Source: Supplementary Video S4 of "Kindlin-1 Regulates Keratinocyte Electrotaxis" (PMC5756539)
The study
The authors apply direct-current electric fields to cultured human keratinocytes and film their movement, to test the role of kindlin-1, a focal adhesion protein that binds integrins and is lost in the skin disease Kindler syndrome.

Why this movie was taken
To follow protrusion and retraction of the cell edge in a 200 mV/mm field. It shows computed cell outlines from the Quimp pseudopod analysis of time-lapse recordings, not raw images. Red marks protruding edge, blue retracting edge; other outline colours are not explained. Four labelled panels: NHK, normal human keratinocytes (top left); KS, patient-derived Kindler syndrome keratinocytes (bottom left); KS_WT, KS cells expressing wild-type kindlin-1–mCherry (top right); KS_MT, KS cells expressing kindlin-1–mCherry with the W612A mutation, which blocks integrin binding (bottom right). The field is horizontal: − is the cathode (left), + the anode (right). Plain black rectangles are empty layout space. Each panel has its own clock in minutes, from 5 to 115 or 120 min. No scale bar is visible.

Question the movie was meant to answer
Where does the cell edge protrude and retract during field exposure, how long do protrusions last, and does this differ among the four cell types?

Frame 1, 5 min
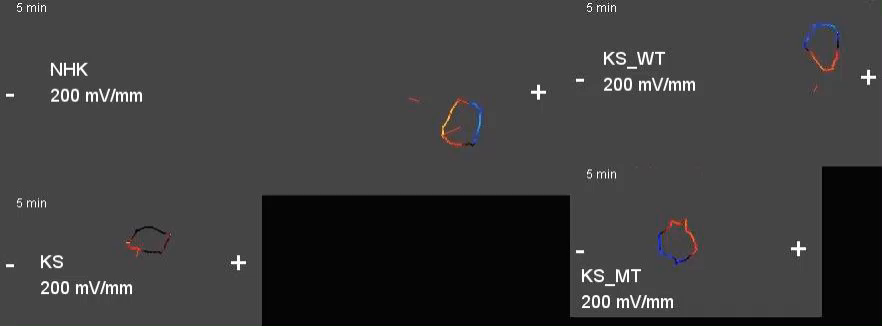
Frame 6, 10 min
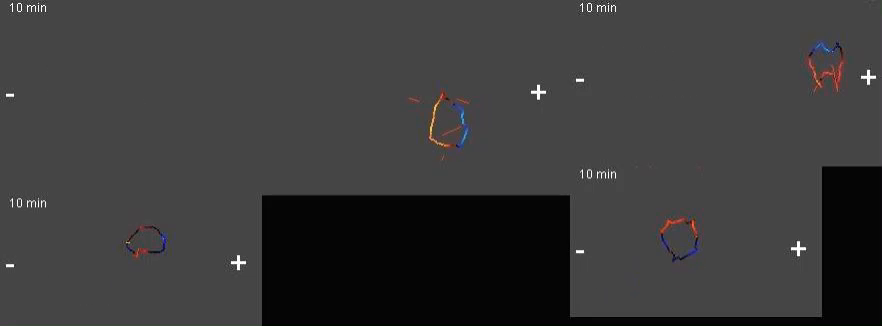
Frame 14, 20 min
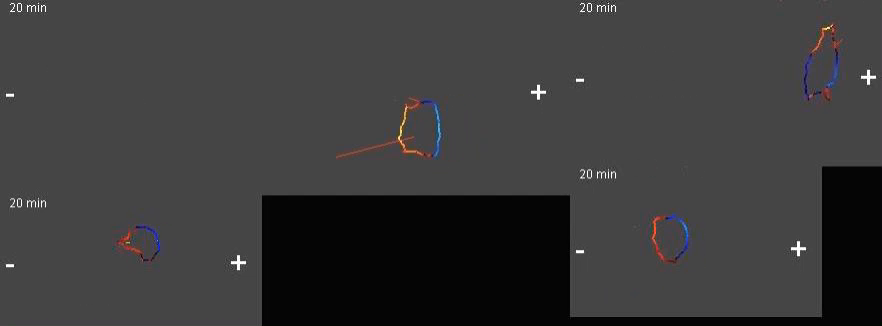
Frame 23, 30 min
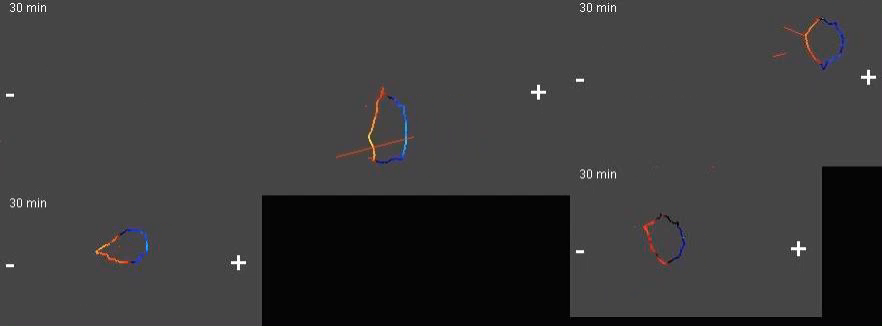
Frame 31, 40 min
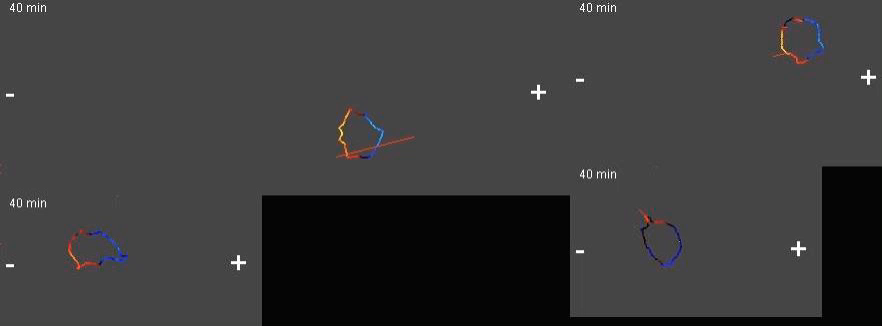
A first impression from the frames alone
The kindlin-1-deficient cell appears to go back over its own path when it reverses, and each cathodal run goes a little farther. Seen: the KS outline moves cathodally almost along the field, then bends obliquely downward on the cathodal part of its route (about 45-55 min). It steps back up that oblique part at 60-65 min and runs down it again at 70-85 min, ending about a third of a cell width past its first turning point. From 85 to 110 min it runs anodally nearly to its start. By my by-eye outline centres, the return has the same bend, with sideways offsets much smaller than a cell width. Travel limited to the field axis would not give a shared bend. Established: keratinocytes deposit laminin-332 on the substrate, and some epithelial cells shuttle over self-laid footprints with growing excursions. Inference: with weak kindlin-1 adhesion on fresh substrate, a self-deposited track may compete with the field and set the reversal axis, so 'losing direction' may mean following the cell's own trail. The KS_MT cell also goes back over part of its route at 95-105 min, but its travel is too short to be strong support. No trail is visible in this movie.

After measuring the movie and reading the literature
One kindlin-1-lacking skin cell retraces its path
One filmed skin cell lacking the adhesion protein kindlin-1 returned almost exactly over its slightly bent outward path in an electric field, but only this one of four such cells that we scored clearly followed a bend that way, and whether it follows a self-laid trail was not tested.

Whether a self-laid trail guides this cell was not tested: no trail is visible, and no raw images of the cell were found. What follows concerns one cell's path.

A keratinocyte in an electric field should head for the cathode. This kindlin-1-deficient cell does so at first, then reverses at 55, 70, 85 and 110 min. The first reader saw it return over its own path, and that is correct. Outlines fitted at all 23 time points put the long anodal return, 3.3 cell diameters, on average 0.05 diameter from its earlier legs, never more than 0.16, or about 0.10 from the first outbound leg alone. Exact retracing with my measurement error would look like this.

How surprising is it? The path is nearly a line, with a bend only 0.4 diameter deep. A straight return would lie within 0.12 diameter on average, and on the second cathodal run a straight line does slightly better. Redrawn turns or a field-biased return rarely match (p about 0.003-0.004), but the cell was picked after being seen. The growing excursion is one increment of 0.38 diameter.

It does not clearly repeat. Of four kindlin-1-deficient cells scored, one, this one, clearly follows a bend. One in S2 misses its bend by up to 0.57 diameter while touching neighbours; one in S1 strays by up to 0.47; another overlaps closely but over one diameter of straight path. Two normal cells without a field also double back, one within 0.10 diameter. Across nine scored legs the return beats a straight line in five, ties in one and loses in three. The comparison cells were chosen because they reverse, so no rate follows. Reversal over the path is not special to kindlin loss or to the field.

A footprint remains possible. Keratinocytes leave laminin-332 on their trails, though cell-deposited laminin-332 slowed them relative to purified laminin. The nearest known result is MDCK cells shuttling over self-laid matrix. The simpler inference is a cell that flips front and rear along a lasting axis, which fits the near-180-degree turns and the two-ended protrusions in Fig. 3, but does not predict the shared bend.

The paper shows snapshots of this cell (Fig. 4a) and dense track overlays; nothing I read reports retracing. Scoring reversals in all recorded tracks, with laminin-332 staining after filming, would decide it.

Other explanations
1) Self-laid footprint (laminin-332 or other matrix), about 20%. For: 0.05 D overlap with a shared bend and a turn 0.38 D beyond the first, in 1 cell; NHK leave laminin-332 on their trails (PMC3341393); MDCK cells reverse at footprint edges and overshoot (PMC8257581); plastic supports. Against: bend-following in 1 of 4 KS cells scored; S2 KS red misses its bend by up to 0.57 D and S1 KS blue by up to 0.47 D; cell-deposited laminin-332 suppressed keratinocyte migration relative to purified laminin; no trail is visible. S1 KS yellow runs along the path of KS magenta, but the two are neighbours in contact.
2) Chance plus selection among reversing cells, about 18%. For: one cell picked after being seen, shallow bend, 5 of 9 legs beating a straight line. Against: p about 0.003-0.004 under two simple nulls.
3) A fixed external guide (scratch, neighbour, debris), about 5%. No raw images of this cell were found in the movies opened, so not excluded.
4) Stage drift or tracking artefact, under 2%. Drift would not by itself restore the same path. Drift in the S4 KS field could not be measured: outlines only. In S1 a clump in the KS 200 mV/mm panel shifted 0 px; the KS100 panel shifted up to 1.4 px and the KS no-field panel gave unreliable values up to 26 px.

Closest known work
Nearest: PMC8257581 (opened in passages). MDCK and Caco2 cells oscillate on 1D lines, attributed to self-laid footprints with fibronectin and laminin shown for MDCK; excursions grow by overshooting the edge; 2D exploration also changes. Same: reversal, reuse of the path, a farther second excursion. Differs: no field, no kindlin loss, hours to days, large n. Left as new: one kindlin-1-deficient cell retracing a shallow bend in a field, cause unknown.
PMC3341393 (opened in passages): NHK deposit laminin-332 on trails; the deposited matrix suppresses migration relative to purified laminin. No retracing in the passages read.
PMC5756539 (source, opened): loss of persistence, no retracing in what was read.
Listing only, not opened: PMC3679067 (another kindlin-1-deficient line); PMC8657402 (laminin-332-rich trails as an assay); PMC13743076 (oscillatory keratinocytes in confinement).

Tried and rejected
Hole-filling segmentations failed or were biased; replaced by an angular outline fit, which failed for NHK at 70-75 min, so S4 NHK was not scored. S4 KS_WT was fitted but not scored for retracing. Automatic dot tracking in S1 and S2 jumped along overlapping trails; positions for the five comparison cells in a check were hand-corrected, and those cells were chosen because they reverse, so no rate can be given. Drift in S2 was not measured. The p = 0 of the random-bow null is not used: its triangular bow cannot mimic the kinked path. The KS_MT return was rejected as evidence because it is too short.

